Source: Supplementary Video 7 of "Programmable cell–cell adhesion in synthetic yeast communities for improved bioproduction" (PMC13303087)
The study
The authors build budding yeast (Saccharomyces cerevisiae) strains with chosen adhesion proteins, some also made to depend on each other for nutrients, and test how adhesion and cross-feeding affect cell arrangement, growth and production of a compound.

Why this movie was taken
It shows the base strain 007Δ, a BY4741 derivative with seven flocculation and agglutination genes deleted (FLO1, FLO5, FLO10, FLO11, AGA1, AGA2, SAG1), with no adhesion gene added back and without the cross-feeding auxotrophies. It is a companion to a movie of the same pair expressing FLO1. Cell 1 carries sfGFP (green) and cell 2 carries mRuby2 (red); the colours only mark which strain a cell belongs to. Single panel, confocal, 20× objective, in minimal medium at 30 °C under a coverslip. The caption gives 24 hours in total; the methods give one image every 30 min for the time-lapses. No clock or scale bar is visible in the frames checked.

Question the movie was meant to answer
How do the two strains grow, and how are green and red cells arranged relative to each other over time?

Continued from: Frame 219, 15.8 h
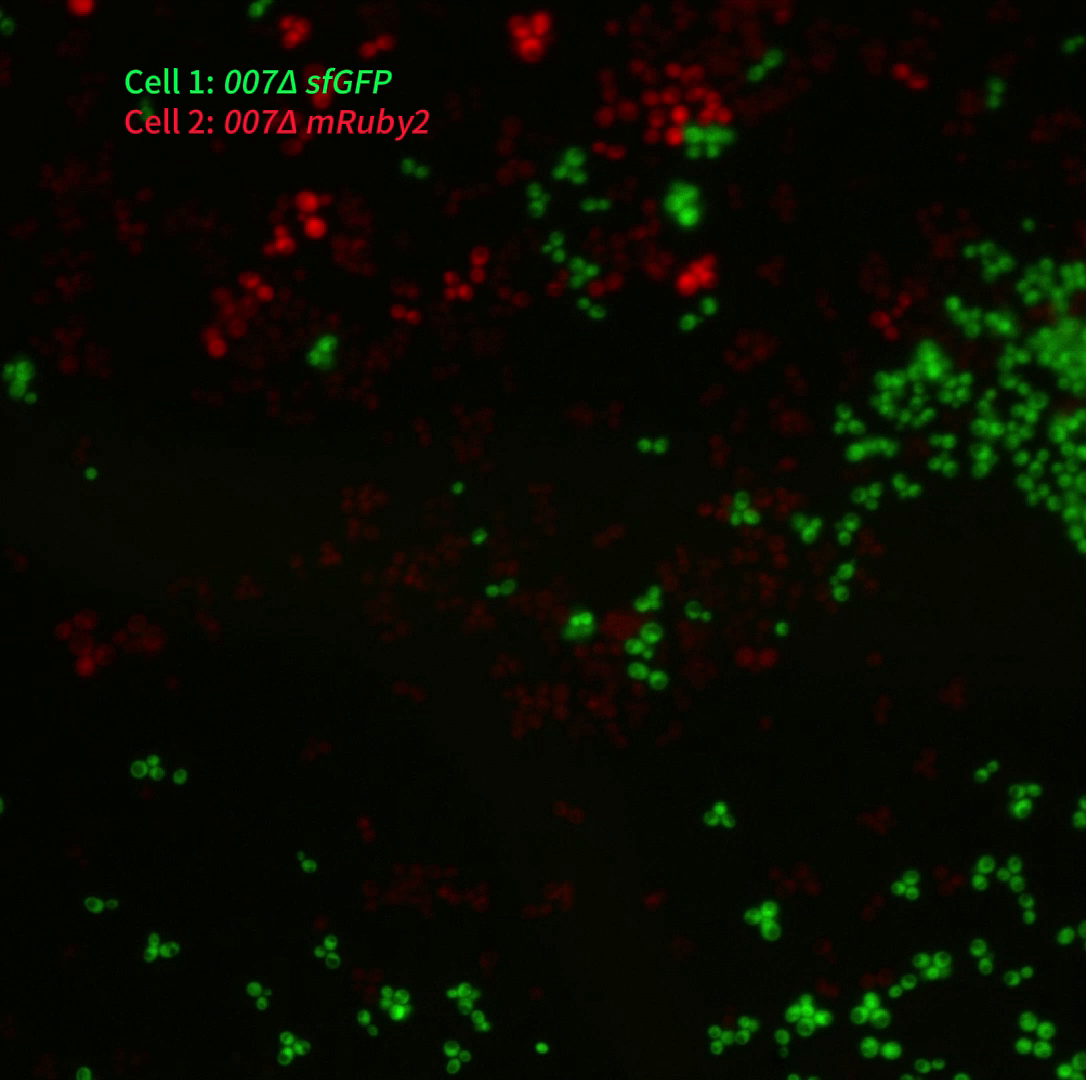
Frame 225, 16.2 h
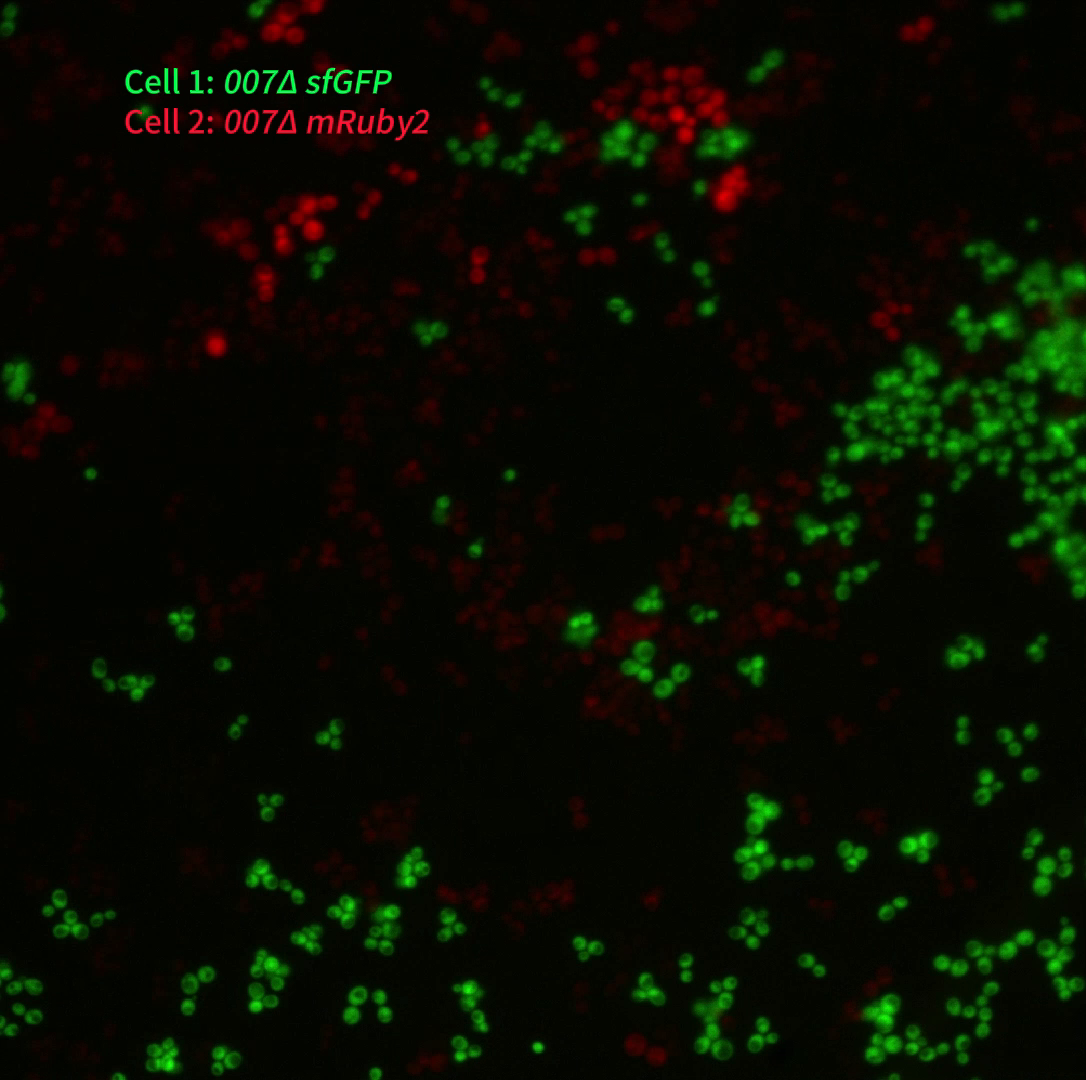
A current is now seeding the lower field with sfGFP families faster than local budding could make them. Far more packets lie there than at 15.8 h, although yeast would complete only a fraction of a division cycle in that time. The immigrants probably bud as they travel: many are pairs or trios of unequal cells, some with small buds, and sharper cells show dark interiors, probably vacuoles excluding cytosolic sfGFP. The packets approach one another yet remain small, so denser company has not produced one clump.

Near the upper edge, sfGFP packets now flank the mRuby2 group on two sides. A bright mRuby2 packet and a bright sfGFP packet below it appear to have drifted together toward that group, so the earlier abutting packet may have been replaced; this contact cannot establish binding. The sfGFP-rich side has spread and filled gaps, while two anchored sfGFP cells remain single. The layout then holds through 16.2 h, probably a repeated image.

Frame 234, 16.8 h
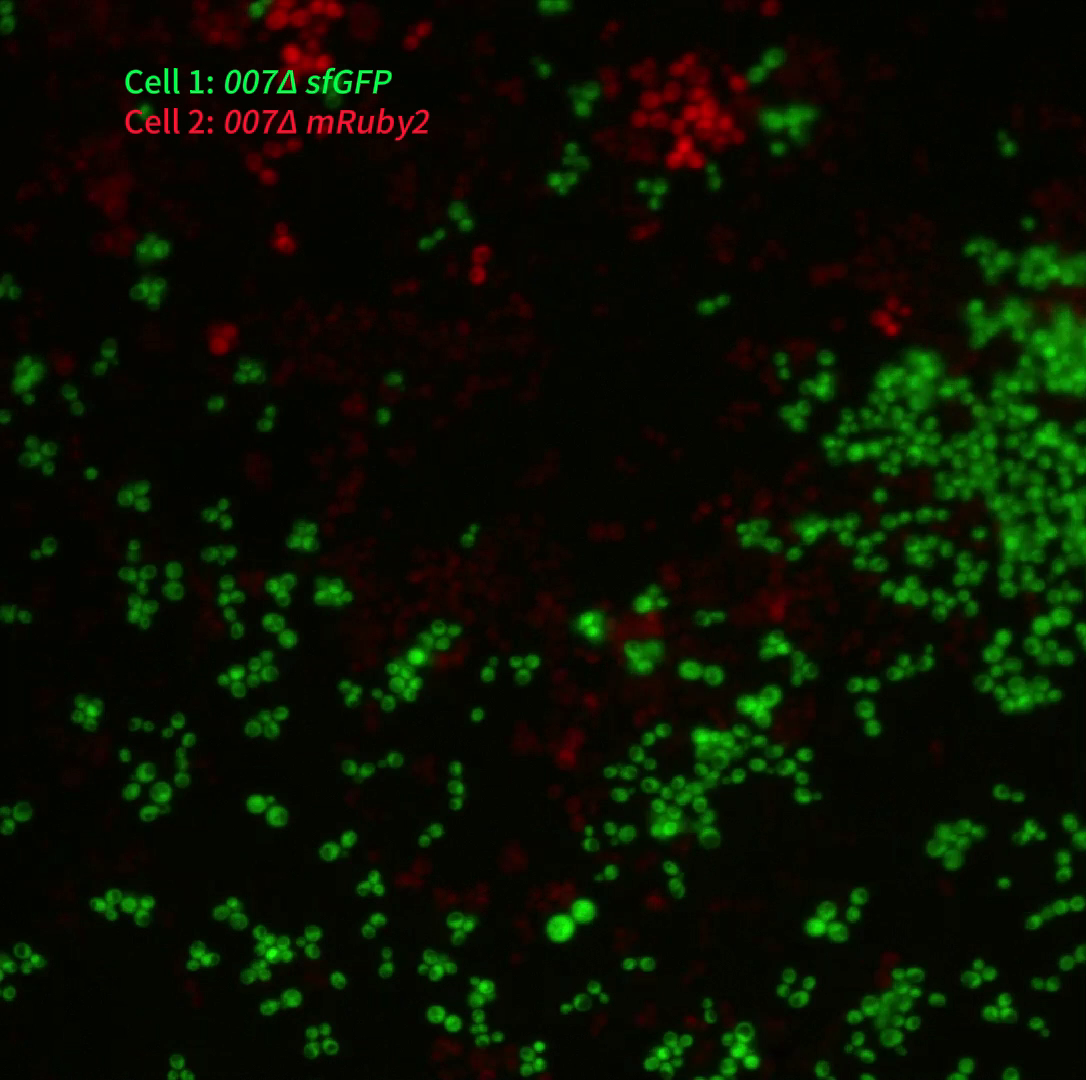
The current is still carrying sfGFP families in from the lower margin and spreading them across the left and middle field, still mostly as pairs to small packets of unequal cells, many probably mothers with buds or recent daughters. So many new families in half an hour again means transport far outpaces budding.

Just below the dim central mRuby2 patch, two leading sfGFP packets advance by 16.4 h, then barely move while followers catch up. This leaves a loose raft of tens of cells, with gaps and individual units still visible. Its leaders probably settled or met crowding, so flow can gather cells without adhesins. The dense sfGFP field likewise gains packets along its lower edge.

The contact near the upper edge gives a mixed answer. The sfGFP packets on one side and below the mRuby2 group move off or are replaced, but an sfGFP pair at its far side keeps its exact place, and a brighter packet slides along that flank without leaving it. Settling on the substrate could hold these neighbours as well as adhesion could. The mRuby2 group itself stays compact, through slow separation or trapping. The two small, anchored sfGFP cells remain in place, still without visible buds.

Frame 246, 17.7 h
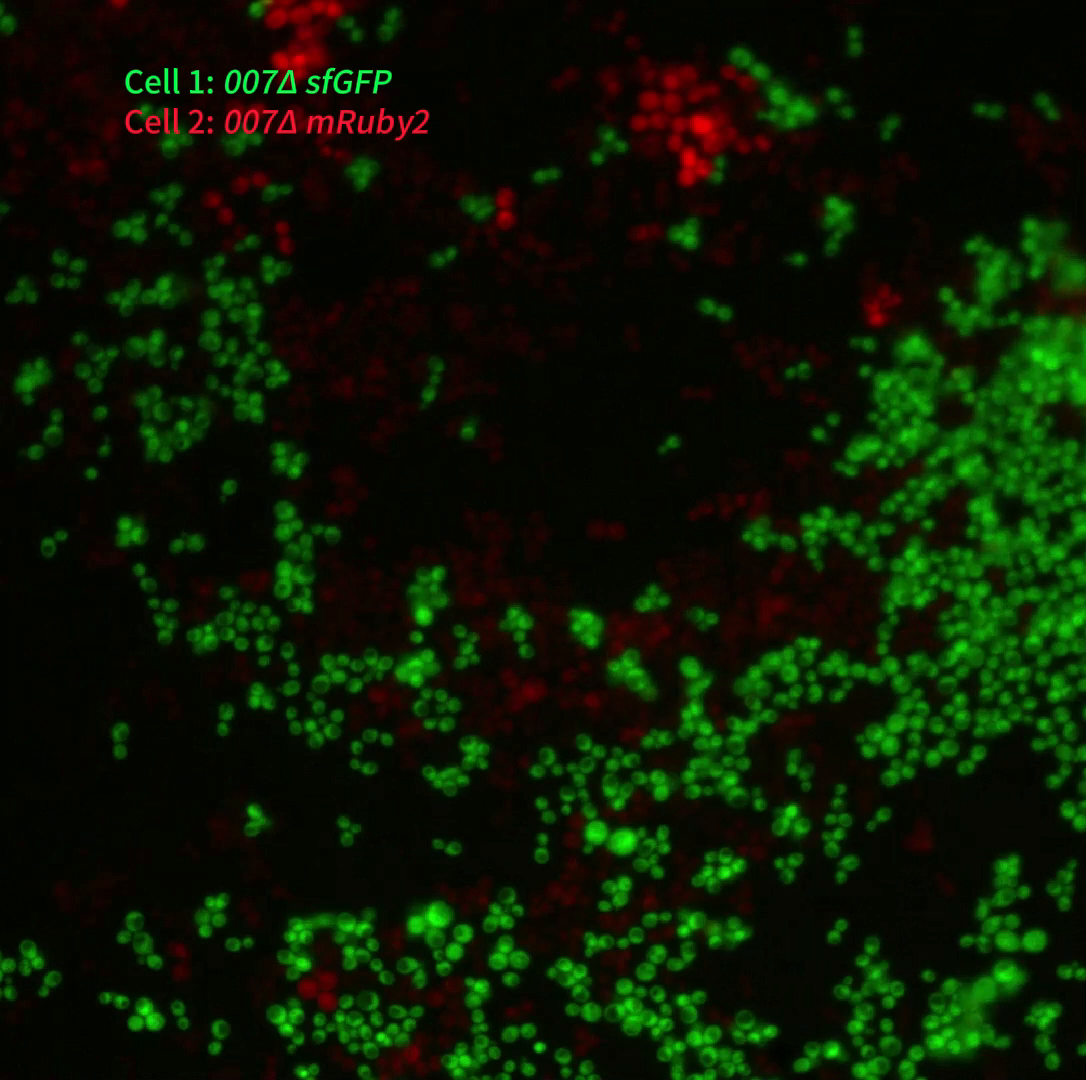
The current is now packing sfGFP families into a loose, nearly continuous band, so crowding is producing large groupings without the deleted adhesins. Just below the dim central mRuby2 patch, the leading sfGFP packets hold nearly still while followers close in, which supports the jam I suggested. The raft now almost meets the dense sfGFP field, itself spreading downward. Gaps and separate cells remain visible along the band, unlike a tightly bound floc. A second wave fills the lower margin while the lower-left field behind the first thins out, so supply is uneven.

Two unusually large, bright sfGFP cells serve as a tracer: they travel and turn together but remain a pair, showing transport without visible division. They may be arrested.

sfGFP packets also line the left and lower edges of the dim mRuby2 patch, with few inside; settled mRuby2 cells may obstruct them. Near the upper edge, the compact mRuby2 group persists with sfGFP cells alongside, though several other neighbours have changed. A few mRuby2 cells sit among the newest sfGFP arrivals, probably mixed by flow.

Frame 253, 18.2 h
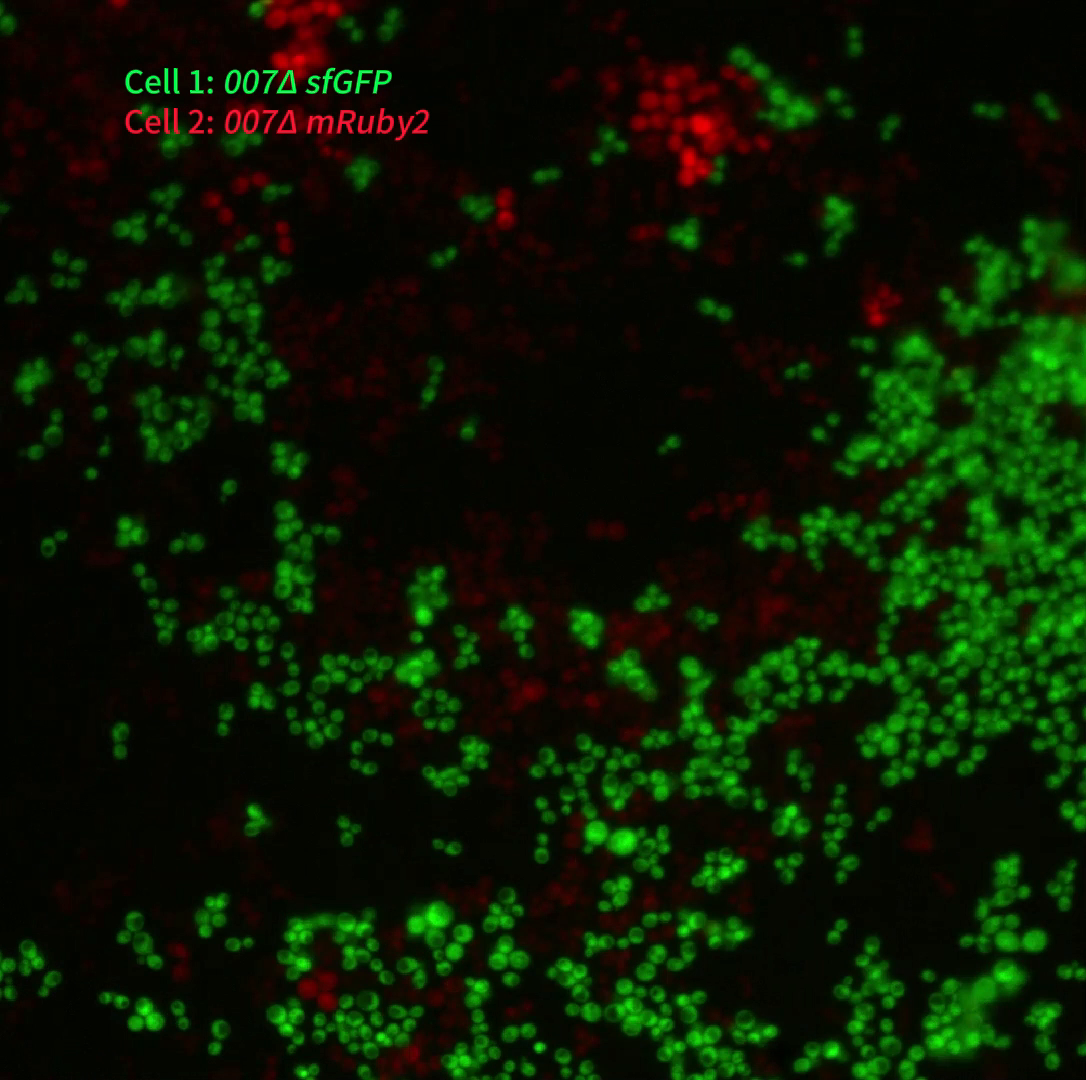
Neither strain visibly grows, divides or moves between 17.7 and 18.2 h. Even isolated sfGFP pairs in open space and packets at the lower margin, which were drifting until now, hold their exact positions and orientations, and no bud enlarges. A jam would stop cells in the raft but not those with free space around them, and unattached yeast normally jostle a little. The population has therefore probably not paused, and this is one image held on screen.

This stillness says nothing about adhesion, growth arrest or the end of the current. The jam I proposed still rests on the earlier interval, when leading packets stalled while followers closed in. The pair of large, bright sfGFP cells likewise gives no new evidence of arrest. The sfGFP packets beside the compact mRuby2 group near the upper edge remain an untested contact until the cells move again.

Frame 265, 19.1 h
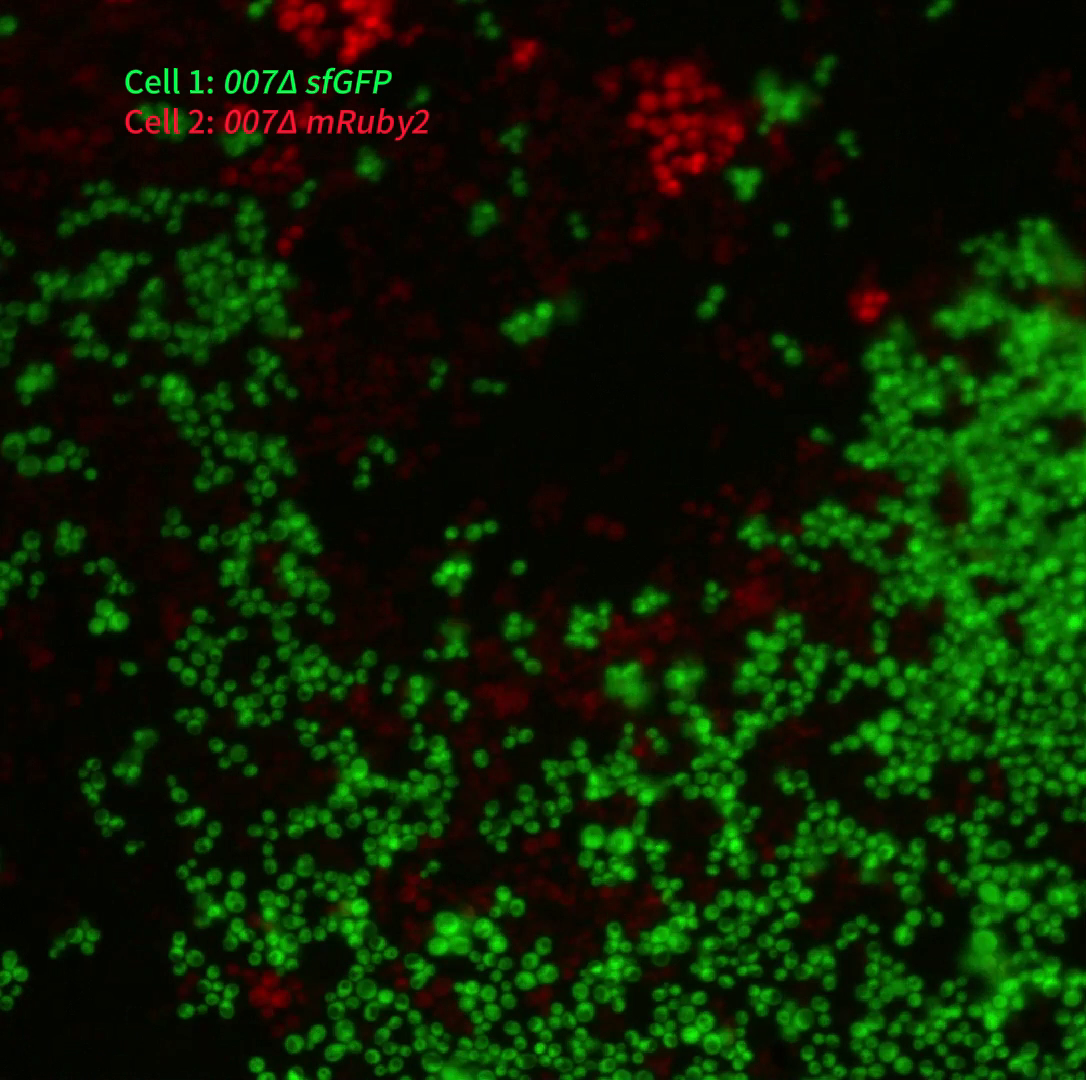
Incoming sfGFP families are now packing in behind cells that have stopped, and the empty strip between the raft and the second wave has closed into a porous network. The large, bright sfGFP pair, a passenger earlier, now barely shifts while smaller cells collect around it, which supports a jam. Movement came in two steps, by 18.4 and 18.8 h, matching half-hourly imaging with each image held, so the earlier stillness was not a pause. Cells clearly still move in, but the area covered by sfGFP grows only about 40% since 17.7 h, equivalent to doubling in roughly two hours, so budding could now supply much of the increase.

Dim mRuby2 patches persist in gaps of the sfGFP network and dense field, giving a patchwork that crowding and local descent could explain without sorting. Near the upper edge, the compact mRuby2 group spreads into a flatter sheet of resolvable cells, probably through settling plus some division. The sfGFP packet along its flank stays, while other neighbours change, and an mRuby2 pair that lay beside a different sfGFP packet has gone: proximity holds only where cells have settled.

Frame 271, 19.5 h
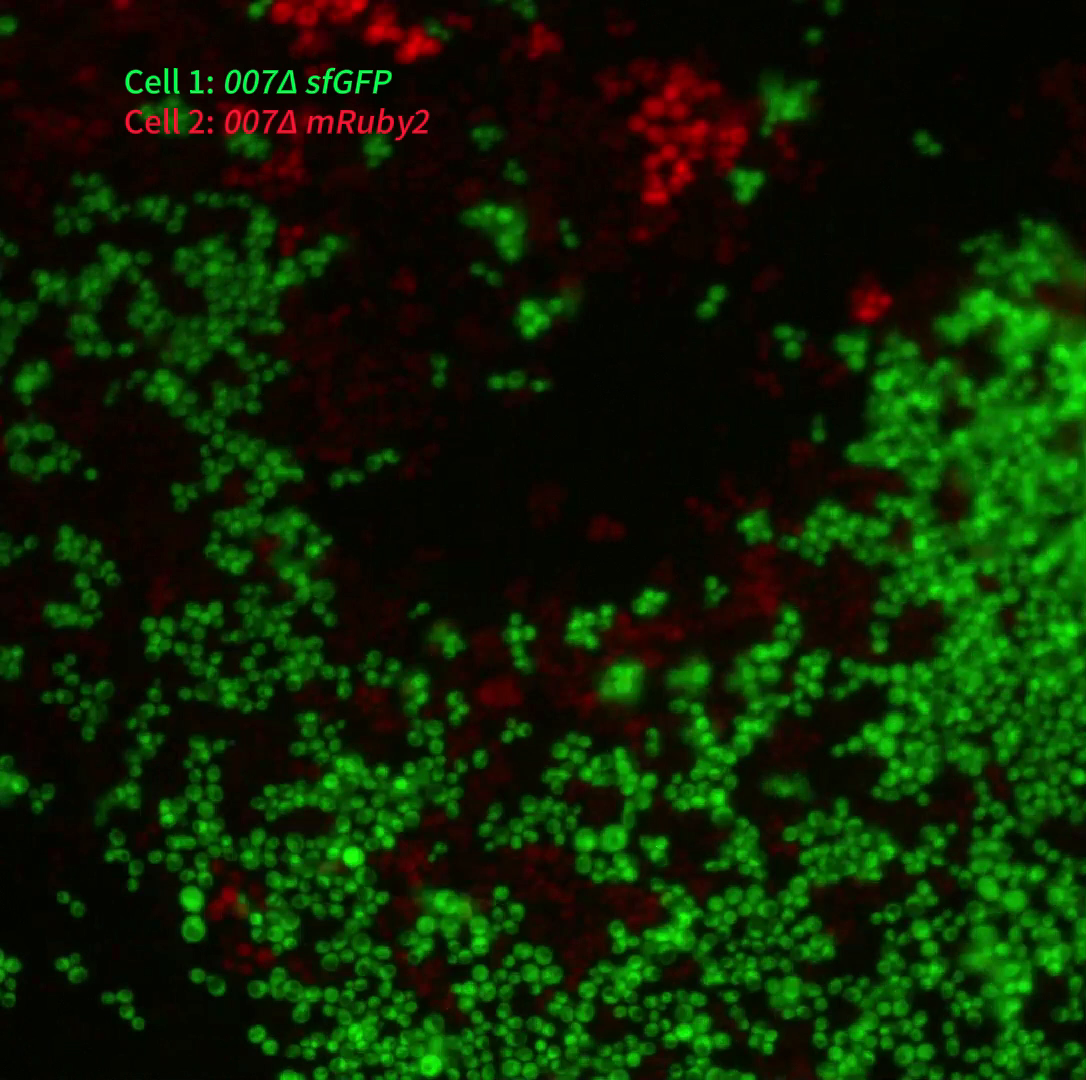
The jam is extending upstream: sfGFP families on the lower-left side have closed into branching chains and rafts, while the cells already packed nearer the dense field barely move. Movement came in one step by 19.2 h, then held, as half-hourly imaging predicts. The first large, bright sfGFP pair keeps its place within the network, but a second such pair has appeared at its left edge. These are probably immigrants, since ordinary cells could hardly swell that much in half an hour. The large size may reflect delayed division, but no image shows their history.

Where cells are less confined, groups still loosen. The flat mRuby2 sheet near the upper edge opens internal gaps, and the group above it draws out into a strand, unlike a tightly bonded floc. Two sfGFP packets beside the sheet stay put this time, but weak flow or settling would explain that without adhesion. The lower-left mRuby2 cluster has shifted or been replaced, now as two patches beside the sfGFP network.

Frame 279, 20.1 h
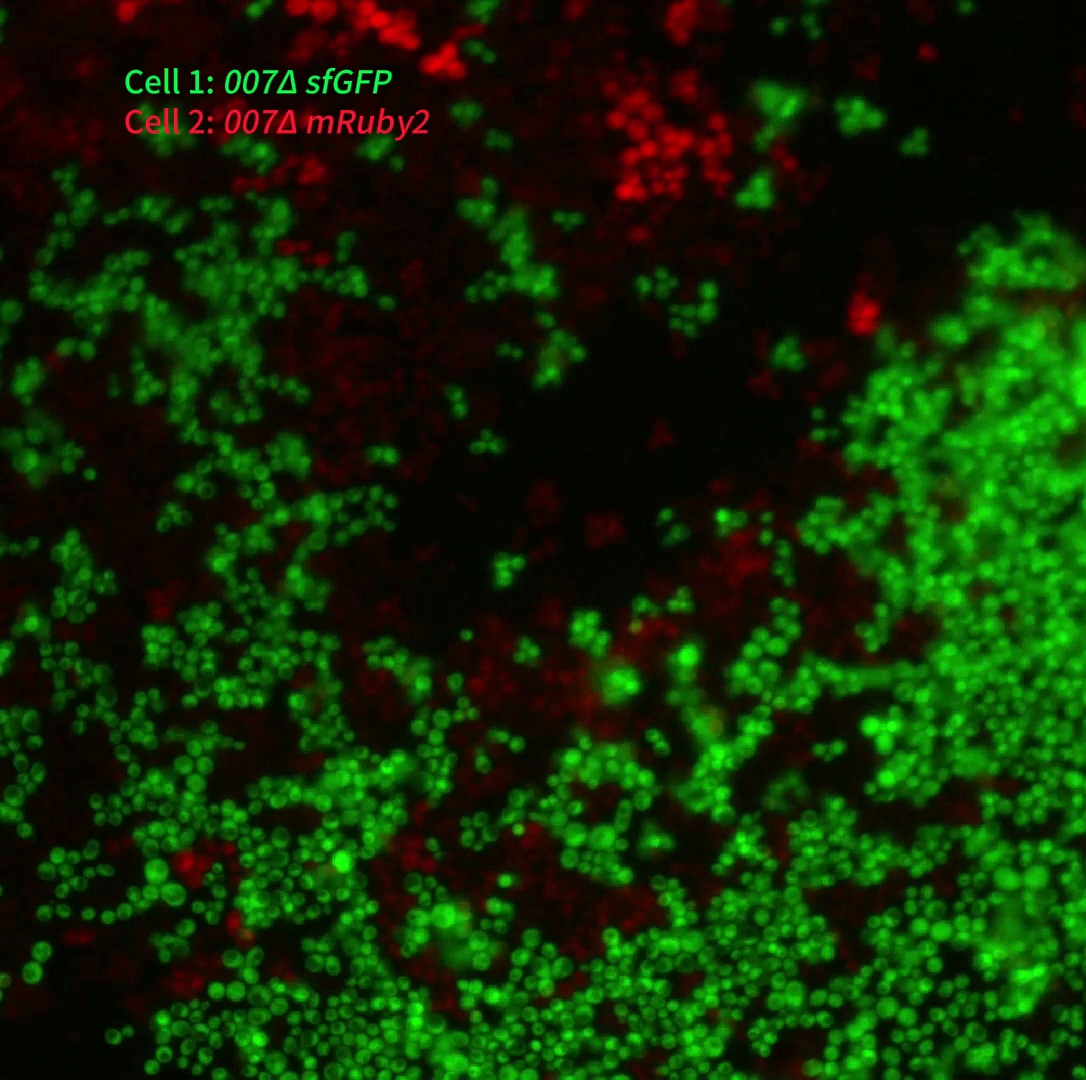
The sfGFP network is thickening and spreading into open ground on the lower-left side, in two steps (by 19.7 and 20.1 h). Many small families join its lower-left edge, more than half an hour of budding could supply, though division probably contributes. Single cells and small gaps remain visible even where packing is tight, and the upper part of the dense field looks blurred, probably because cells are stacking above one another.

The second large sfGFP pair and the mRuby2 cluster beside it shift a similar distance in the same direction by 19.7 h, then slow. Adhesion could explain this, but so could a shared push from the current or from growing neighbours. The pair also pivots and the cluster changes shape, so they do not move as one rigid unit.

Near the upper edge, the flat mRuby2 sheet opens wider gaps between its cells. That loosening continues even as sfGFP crowding increases elsewhere, consistent with weak cohesion between siblings. The two sfGFP packets beside it hold nearly still, without closing onto it.

